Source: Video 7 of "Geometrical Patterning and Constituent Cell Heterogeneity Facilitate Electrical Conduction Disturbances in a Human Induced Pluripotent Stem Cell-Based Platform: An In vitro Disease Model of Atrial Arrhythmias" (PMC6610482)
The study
The authors make atrial-like cardiomyocytes from human induced pluripotent stem cells (line 201B7, treated with all-trans retinoic acid), grow them as flat sheets in silicone molds of different shapes, with or without human atrial fibroblasts, pace them electrically and map electrical activity optically.

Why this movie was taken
It shows a sheet of atrial-like cardiomyocytes alone in the uniform 'non-isthmus' mold (12 mm wide strand, no change in width), under constant 6.5 Hz field stimulation delivered at the left area of the mold, outside the recorded region. Cells carry the voltage-sensitive dye FluoVolt; blebbistatin stops contraction. The grey image is the recorded field; the coloured overlay presumably marks processed dye signal, but its scale is not given. It is unsure why the left of the field is darker. Field about 5.8 x 4.8 mm, about 30 µm per pixel. Recording was at 5 or 10 ms per frame; playback timing is not stated. Single panel.

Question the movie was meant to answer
How does electrical activity behave across this sheet during rapid pacing?

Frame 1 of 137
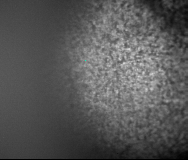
This is a flat sheet of human atrial-like cardiomyocytes, working as one electrically coupled tissue. In cardiac muscle generally, a depolarised cell passes current through gap junctions to its neighbours, their sodium channels open, and the action potential spreads as a wave. Each cell then stays refractory until it repolarises enough for its sodium channels to recover. Retinoic acid steers the stem cells toward an atrial fate, typically with brief action potentials that suit fast rates. FluoVolt brightens as the membrane depolarises, while blebbistatin blocks myosin, so a motionless sheet may still be firing.

Pacing at 6.5 Hz leaves about 154 ms between stimuli for the cells to fire, repolarise and recover. The test is whether every beat crosses the sheet or whether some slow, block or turn back. Because this strand keeps one width, an advancing wave should not suddenly have to excite a larger mass of tissue, as it would leaving an isthmus.

At this instant the sheet shows no organised activation: the overlay marks only one isolated spot, more likely noise than a beat. The cells are probably between waves, though depolarisation below the display threshold would look the same. The mottled fluorescence shows dye-loaded tissue; the smooth, darker region nearer the stimulus could be poorly stained, poorly lit or cell-free.

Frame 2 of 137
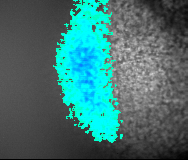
A paced beat has probably just entered the sheet: within one frame, cells along a broad band on the stimulus side depolarise together, while those farther away remain unmarked. The forward edge is almost straight and spans most of the field, as expected when well-coupled cells pass current evenly to resting, excitable neighbours. The lower part lies slightly ahead, so the wave may arrive at a small angle. Marked cells with a stronger overlay value lie mid-band, perhaps further into their upstroke, although the scale is unknown.

The rear border need not be repolarisation, because it follows the fading of the dye signal, and cells behind it may be firing unseen. The band reaches into the darker margin, suggesting that at least this part holds weakly stained or poorly lit cells, unless light is scattering in.

The single spot I called noise lies inside this band, so it may instead have been the first cells to cross threshold.

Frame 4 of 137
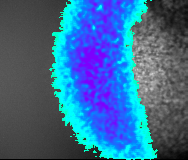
The beat is now travelling through the sheet: cells ahead of the band depolarise in turn, away from the pacing side, so cell-to-cell spread is carrying the wave. Cells already marked move to stronger overlay values, with the strongest zone mid-band extending forward. This supports the earlier guess that stronger values mean fuller depolarisation, although temporal filtering may stretch the apparent upstroke. The rear border stays almost fixed, so no repolarisation is visible yet.

The front is no longer nearly straight. In two frames it advances about 0.6 mm through the middle but about 1 mm near the lower side, and a tongue runs ahead at the upper side. If frames were not resampled, that is roughly 3 to 11 cm/s, given 5 or 10 ms per frame. Middle cells probably conduct more slowly, through weaker coupling or incomplete sodium-channel recovery from the previous beat. Alternatively, their bright resting fluorescence may delay threshold crossing. The middle front still advances, so this is uneven conduction, not block.

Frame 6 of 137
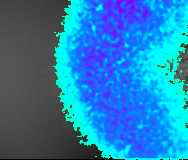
The beat now captures nearly the whole recorded sheet: both flanks reach the far edge, leaving a small unexcited pocket of cells between them. The front first becomes a deep notch, with its middle advancing only about 0.3 mm in one frame, then gains roughly 1 mm in the next. The middle cells are probably now fed by current from both flanks as well as from behind. Converging current excites a concave front more easily, and closing flanks also make its tip seem faster than local conduction.

The delay persists into the pocket, where resting fluorescence is dimmer, which weakens my suggestion that brightness alone caused it. Slower middle conduction remains possible, as does delay inherited from upstream.

Cells activated early, mid-sheet, have dropped from the strongest overlay values, and the rear border has shifted slightly forward. They are probably starting to repolarise, as expected of brief atrial-like action potentials, while cells near the upper side remain near peak.

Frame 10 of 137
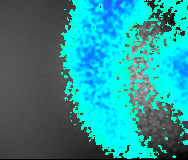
The whole recorded sheet has fired, and its cells are now repolarising, but not in the order they fired. The late pocket fills within one frame, so this beat captured every marked region without block. Overlay values then fall first along a curved strip mid-sheet and out along both flanks, and the strip drops below threshold, the lower flank leading. Beyond it, the late-firing pocket is still depolarised, so in this far part recovery echoes the notched activation front.

The stimulus-side band breaks the pattern: its cells fired first, yet they remain marked while later-firing flank cells have recovered. The band is fading everywhere, which argues against a new beat. Its action potentials may last longer, or thresholding a signal of uneven size may exaggerate the difference. The rear border's small earlier shift was not the start of recovery: the border stays almost fixed until the last frame, when it retreats about 0.2–0.3 mm just as the strip opens ahead of it. Only the weakly marked margin and the mid-sheet strip are therefore recovering, on either side of the band.

If real, this uneven recovery could leave neighbouring cells unequally ready for the next stimulus.

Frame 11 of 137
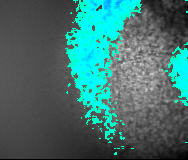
The sheet is repolarising fast: within one frame, the recovered mid-sheet strip widens to take in almost all the cells between two shrinking depolarised zones. In cardiac muscle generally, outward potassium currents end the action potential, and coupling smooths timing differences between neighbours. The late-firing pocket shrinks to a small patch at the far edge, still fitting its late activation.

The stimulus-side band narrows from both borders toward its core. Its lower end, already weakest, breaks into islands, while the upper part persists. A larger signal alone does not explain the band's survival: band and mid-sheet cells reach similar peak overlay values, yet band cells stay above half their own peak for about seven frames and mid-sheet cells for only four to five. Band cells therefore probably have longer action potentials in this beat, although the overlay scale is uncalibrated. The border's retreat toward the stimulus should not be read as a wave travelling backward.

If frames were not resampled, about 45–90 ms have passed since the beat appeared. Most cells therefore probably have time to recover before the next stimulus, although unmarked cells may still be partly refractory.

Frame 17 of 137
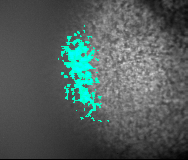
The sheet finishes repolarising, and the next beat enters on the stimulus side. The late-firing pocket drops below threshold within one frame, while the stimulus-side band thins over about three frames into scattered islands, with its upper end among the last to clear, before all cells are briefly unmarked. Cells mid-band then depolarise together at low overlay values, as expected early in an upstroke.

The two beats appear about 15 frames apart. If each stimulus captures the sheet, 154 ms separates them, so recording was probably at 10 ms per frame; 5 ms would imply roughly 13 Hz. That narrows my earlier front estimates to about 3–5 cm/s, slow for cardiac tissue, and the time to frame 11 to about 90 ms.

The upper band, marked until late, is not yet re-excited. Its cells may still be partly refractory, although an angled arrival or the threshold could also explain the delay.

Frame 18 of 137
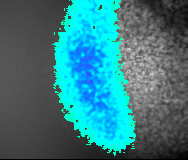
The second beat captures the whole width of the visible sheet on the stimulus side: within one frame, about 10 ms by the earlier estimate, sparse islands of depolarising cells merge into a continuous band. The upper cells fire too, so any leftover refractoriness there caused at most a brief delay, not block, which weakens that suggestion of mine. The lower cells again lead, by about 0.5 mm, repeating the first beat's slant. This repeat suggests that a stable property, such as an angled arrival or uneven coupling, shapes the wave.

The cells marked first now show the strongest overlay values, consistent with a further stage of the upstroke. The band also extends slightly backward toward the stimulus, probably because weaker signals there cross threshold later, not because a wave is returning. For the same reason, the forward edge's jump of about 1 mm probably overstates conduction speed. Cells farther ahead remain unmarked.

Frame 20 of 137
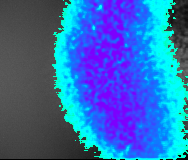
The second beat sweeps almost the whole visible sheet as a coherent wave: cells depolarise in sequence away from the stimulus side, and after two frames the lower and middle far edge is captured, leaving only an upper far strip unmarked. The front gains about 0.7 mm, then 1 mm. At 10 ms per frame, that is roughly 8 cm/s, though threshold crossing still blurs the estimate.

The first beat's central notch does not return. Middle cells now keep pace with their neighbours, and the last unexcited cells lie higher up. This weakens fixed weak coupling or staining as the cause, and limits my claim of a stable property to the slant. Incomplete recovery from a preceding unseen beat could have slowed the middle cells then, but start-of-recording processing might also have distorted that front.

Cells behind the front reach stronger overlay values across a widening core, as expected while depolarisation develops. The rear border barely moves, so no recovery is visible yet.

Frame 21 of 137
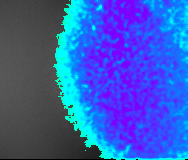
The second beat now captures every part of the sheet that gives a readable signal. Cells in the upper far strip, the last to be excited, fire within one frame, so the wave reaches the far edge without block. From the same stimulus-side cells to the middle of the far edge, this beat takes about three frames (30 ms by the earlier estimate), against nearly five for the first, so conduction is clearly faster. The gain is greatest through the middle, where conduction roughly doubles to about 9 cm/s. Far-edge cells still have the weakest values among the cells near the front, consistent with being earliest in their rise.

Peak depolarisation follows the front. The strongest values spread forward, especially in the upper sheet, while cells nearer the stimulus begin to lose theirs. Those early cells have probably passed their peak and started to repolarise. The rear border also steps slightly forward and its weak rim broadens, probably because small signals there drop out first. Far cells strengthen over two or three frames, longer than a typical cardiac upstroke, so exposure time or smoothing probably stretches the rise.

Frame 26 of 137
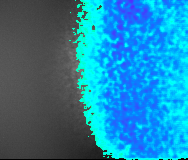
The sheet reaches its fullest depolarisation and then repolarises almost everywhere together. Far-edge cells, last to fire, strengthen for one more frame before overlay values fall across the tissue, as expected when outward potassium currents overtake inward calcium current. Those far cells then weaken faster than mid-sheet cells, which fired earlier, so recovery does not simply retrace activation. They may have shorter action potentials, or simply smaller signals.

The rear border holds at first, then retreats about 0.6 mm through the middle in the last two frames. Weak signals dropping out contribute, but margin cells also repolarise a little sooner than in the first beat: they stay above half their peak for about five and a half frames instead of six and a half, roughly 10 ms less. The retreat uncovers mottled fluorescence, supporting the presence of dye-loaded cells under this margin.

At a similar stage of the first beat, most cells were already unmarked; now nearly all beyond the margin remain marked, and no mid-sheet strip has opened. That uneven recovery is therefore not fixed. Action potentials may be alternating in duration, lengthening mid-sheet while shortening near the stimulus, but start-of-recording processing could also have distorted the first beat.

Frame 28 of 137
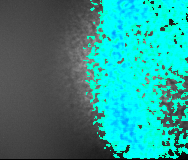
The sheet moves into late repolarisation, about 110 ms after this beat appeared by the earlier timing. Cells lose overlay value everywhere over two frames. The rear border retreats about another 0.4 mm, so cells near the stimulus, which stayed marked longest in the first beat, now recover early. The first large gaps then open suddenly in the lower far part, while a strip in the middle of the sheet keeps the strongest values.

At the far edge, the lower cells fired before the upper ones and now drop out first, so recovery there follows activation order. Recovery thus closes in from both ends on mid-sheet cells, the very cells that recovered first in the previous beat. Small scattered holes are probably threshold noise, since coupled neighbours should not differ so sharply in voltage.

Most mid-sheet cells remain marked later into this beat than in the first, whereas stimulus-side cells are ahead. If duration is alternating, these two regions are alternating in opposite phase. With the next stimulus probably about 40 ms away, mid-sheet cells have little time to recover sodium channels, so the coming beat could conduct more slowly there.

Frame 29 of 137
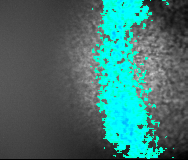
Far-side cells cross late repolarisation almost together: in one frame, about 1.5 mm of tissue drops below threshold, leaving a band roughly 1–1.3 mm wide. If this edge were a travelling recovery wave, it would be moving at about 15 cm/s, faster than activation did. More likely, outward potassium currents had already brought these cells to similar voltages, so one small further fall cleared them all.

The surviving band is not the first beat's band: it lies about 0.9 mm farther from the stimulus, over mid-sheet cells that were among the first to recover last time. Cells of the old stimulus-side band have largely cleared. A fixed difference in dye signal cannot produce this swap, so action potential duration has probably lengthened mid-sheet and shortened upstream, with a narrow zone between where it changes little.

Mid-sheet cells had mostly cleared about nine frames after the first beat appeared; many are still marked after twelve, or at least 30 ms longer. In the heart, neighbouring regions alternating long–short and short–long on the same beats are called discordant alternans (PMC5655020), a reading these two beats allow but do not prove. The next stimulus is probably about 30 ms away, giving mid-sheet cells the least time to recover.

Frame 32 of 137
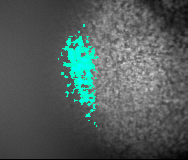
The sheet finishes repolarising and, about 10–20 ms later, fires again: the remaining mid-sheet band breaks up and clears, every cell is briefly unmarked, then a patch about 2.5 mm long depolarises. This third beat comes about 15 frames after the second, matching 154 ms if 10 ms per frame holds, so two successive intervals now fit one captured beat per stimulus.

The last cells to clear lie mid-sheet, mainly toward the lower side, well downstream of the upper stimulus-side cells that cleared last in the first beat. That weakens my idea of fixed, longer action potentials in the upper band.

The new patch lies upstream of the lingering band, largely in cells that stayed marked longest in the first beat but dropped out earlier in the second, and so had longer to recover. Its forward edge stops short of the band's last position. The mid-sheet cells may still be partly refractory, or the wave may simply not have reached them; low overlay values suggest an early upstroke, so block cannot be inferred.

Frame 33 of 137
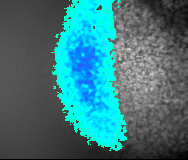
The third beat takes hold across nearly the full visible width of the sheet and starts to conduct forward. In one frame, about 10 ms by the earlier timing, the patch becomes a continuous band as cells at its upper and lower ends fire and the front gains about 0.6 mm through the middle. It now enters cells that were among the last to repolarise after the second beat, so the block I left open has not occurred here: enough of their sodium channels had probably recovered.

The lower cells cleared late, yet they again lead, by about 0.3 mm. This third slanted front favours an angled arrival or stable coupling differences over leftover refractoriness. The front's gain is slightly smaller than the second beat's at this stage, but one threshold-based step cannot establish slowing.

The first-marked cells now carry the strongest values, further into their upstroke. The rear border spreads backward again, probably as weaker signals cross threshold late.

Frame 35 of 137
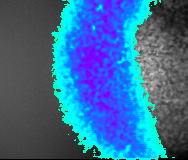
The third beat conducts more slowly than the second through the middle of the sheet, probably because these cells had less time to reset their sodium channels: they had been unmarked for only about 40 ms, against nearly 80 ms before the second beat. The middle front gains about 0.4 mm per frame, roughly 4 cm/s at 10 ms per frame. The second beat had reached nearly the whole far edge three frames after appearing; this one leaves a large far region unexcited, though conduction has not stopped.

The front also becomes concave again: cells along both sides fire ahead and the upper-middle lags, much as in the first beat. That weakens my suggestion that start-of-recording processing caused the first notch. Mid-sheet, the sequence fits alternation: after a short first action potential, the second beat ran fast; after a longer second one, the third runs slowly. Three beats cannot prove it.

Behind the front, cells strengthen toward peak while the rear border barely moves, so recovery is not yet visible. If alternation is real, this beat should repolarise early mid-sheet, while the stimulus-side cells, which rested longer, should again stay depolarised late.

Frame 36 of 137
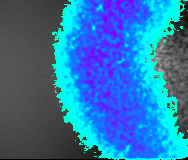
The third beat keeps conducting unevenly. Cells along the lower side now carry it to the far edge and the upper side is close behind, while a pocket in the upper-middle far sheet is still waiting to fire. In one frame the upper flank gains about 0.9 mm and the middle about 0.5–0.6 mm, roughly 9 and 5–6 cm/s at 10 ms per frame, so the notch deepens even though the middle speeds up slightly.

Four frames after appearing, the second beat had captured the whole readable sheet, whereas this one closely resembles the first beat's notched stage. That supports alternation, with sodium channels in the middle cells probably less recovered. Onset timing, however, is uncertain by about a frame.

Early-firing mid-sheet cells lose some of their strongest values while cells farther forward and on the upper side gain them, so peak depolarisation follows the front. The second beat showed this at the same stage, so early repolarisation is not yet evident.

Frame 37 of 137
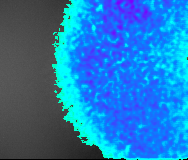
The third beat captures the whole readable sheet: the waiting pocket fires within one frame, leaving only a speck at the far edge unmarked. Like the first beat, this one conducts late through the middle but does not block. Its roughly 1 mm gain, nearly double the previous middle step, probably reflects current converging on the pocket from both flanks and behind, so it should not be read as recovered conduction speed. Overlay values weaken toward the far edge, placing those cells earliest in their rise.

Between the same stimulus-side cells and the middle of the far edge, the wave takes about 4.4 frames, against 3.1 for the second beat. Through the middle alone it averages about 5 cm/s, against 9. The slowing therefore does not depend on when each beat is judged to begin, which strengthens the case for alternation.

Mid-sheet and lower cells have meanwhile lost most of their strongest values, which persist mainly in the upper sheet. These cells have probably begun repolarising, giving the first tentative support for the predicted early recovery. The rear border barely moves, so a shorter action potential is not yet shown.

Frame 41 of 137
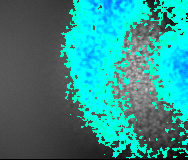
The third beat repolarises early mid-sheet, as predicted if action potentials alternate in duration. Far-edge cells, last to fire, strengthen for one or two frames while mid-sheet cells already weaken. A curved mid-sheet strip then drops below threshold about nine frames after onset, surrounding the late-firing pocket, which stays depolarised.

This closely repeats the first beat. The second still had nearly every cell marked at this age, and its first large gaps came about two frames (20 ms) later. The strip and notch thus return on alternate beats, so start-of-recording processing is now an unlikely cause of either, and a long–short rhythm at the pacing rate (alternans) is better supported.

Short recovery usually shortens the next action potential, probably by limiting calcium current or calcium release. This fits both regions. Mid-sheet cells recovered last before this beat and now repolarise first; upper and middle stimulus-side cells recovered earlier, rested longer, and now outlast the strip. The two regions therefore alternate out of phase, which makes the alternans spatially discordant. If alternans continues, the fourth beat should conduct faster, without a notch.

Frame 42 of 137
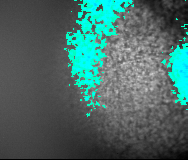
The third beat is completing an early, uneven recovery. Within one frame (about 10 ms), the recovered mid-sheet strip roughly doubles to about 2 mm wide and both flanks clear, leaving the late-firing pocket and an eroding upper stimulus-side band. Outward potassium currents have probably brought most cells close to rest together, so the widening need not be a travelling wave.

The sheet is now about as recovered as the first beat was at a similar age, and mid-sheet it is well ahead of the second, which further supports alternans.

Along the stimulus side, the upper and middle cells again outlast the lower ones, as in the first beat. Across the three beats, the upper and middle band goes long, short, long, while its lower end and the mid-sheet go short, long, short. Lower-band cells are therefore grouped with the mid-sheet, with a slanting line of little change between them and the upper band. The opposite phases persist when each signal is scaled to its own peak, so signal size alone does not explain them.

The next stimulus is probably about 50 ms away, giving mid-sheet cells more recovery time than before the third beat.

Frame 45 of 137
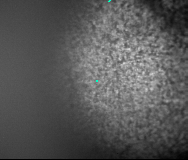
The sheet finishes repolarising from the third beat, and its cells rest before the next stimulus, probably about 20 ms away. The far pocket shrinks to a remnant in one frame and clears by the next. It stayed marked for roughly 60–70 ms, much like the mid-sheet strip, so its late recovery mainly reflects late firing rather than a much longer action potential.

Upper and middle band cells on the stimulus side remain marked for up to about 110 ms. Their overlay breaks into scattered islands around a central core and then disappears almost everywhere, without a moving front. The islands fit a fading signal crossing threshold unevenly, but these cells also hold half their peak for about 70 ms, against under 50 ms mid-sheet, so their action potentials are probably longer in this beat. Two leftover specks lie within islands present a frame earlier, so they are probably residual signal, not new activation. The isolated spot in frame 1 could likewise have been a remnant of an unseen beat.

Mid-sheet cells have already been unmarked for 30–40 ms, which should favour faster conduction next.

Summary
Atrial-like cardiomyocytes act here as one coupled sheet. Depolarised cells pass current through gap junctions, neighbours fire, and outward potassium currents restore rest. FluoVolt reports nine beats over the 137 frames, beginning at frames 2, 17, 32, 48, 63, 78, 93, 109 and 124. Their mean spacing is 15.3 frames, so if each matches a 154 ms stimulus, recording ran at about 10 ms per frame.

Each wave enters on the stimulus side and captures the readable sheet within roughly 30–50 ms. Odd beats advance with a lagging middle, at about 5–6 cm/s, and mid-sheet cells stay marked about 70 ms. Even beats conduct through the middle at about 9 cm/s and stay marked there about 115 ms. Cells near the stimulus begin in the opposite phase, slightly longer in odd beats than in even ones. This is spatially discordant alternans of duration, accompanied by alternating conduction.

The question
The movie answers it well for this sheet and rate. Electrical activity probably follows 6.5 Hz pacing one-to-one: all nine waves cross away from the stimulus, without visible block, reversal or re-entry. The response is not uniform, however. Frames 6 and 35–36 show the delayed middle of odd beats, whereas frame 20 does not. Recovery opens mid-sheet in odd beats (frames 10 and 41) but closes in on mid-sheet from both ends in even beats (frames 28–30 and 59–61).

The pattern also evolves. At the middle of the far edge, even beats are the longer ones at first (about 80 against 50 ms in beats 2 and 1), but by beats 7–9 odd beats are longer (about 80 against 45 ms). The stimulus-side phase difference meanwhile fades.

The frame interval is inferred, stimuli are not marked, and the overlay scale is uncalibrated, which blurs absolute speeds and durations. The poorly readable margin could hide local failures.

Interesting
1. *Discordant alternans in a strand of uniform width.* Neighbouring regions alternate out of phase, even when each signal is scaled to its own peak. In computer models, discordant alternans can arise in uniform tissue: a slow beat reaches downstream cells late, giving them longer to recover, so they respond with a longer action potential (PMC6291170). Built-in regional differences or calcium cycling could also contribute. Confidence: high for the pattern, low for its cause. Test: image calcium with voltage, vary the pacing rate, and pace from the opposite side to see whether the boundary moves.

2. *A reversing far edge.* The late-firing pocket changes from short to long on odd beats, so a second boundary enters the sheet between about beats 4 and 7. In models, discordance can lead to conduction failure and re-entry (PMC6291170), although neither occurs here. Confidence: moderate, because the pocket is cut off by the edge of the field. Test: record longer, over a wider field, and look for block where the recovery gradient is steepest.

3. *Conduction delay without a geometric cause.* Mid-sheet cells have rested only about 40 ms before each later odd beat and about 80 ms before each even one, which probably leaves fewer sodium channels available on odd beats. The slant, with lower cells leading, recurs in every beat and more likely reflects angled arrival or coupling. Confidence: moderate. Test: map activation at slower rates, apply a premature stimulus, then stain the same sheet for connexins and sodium channels.

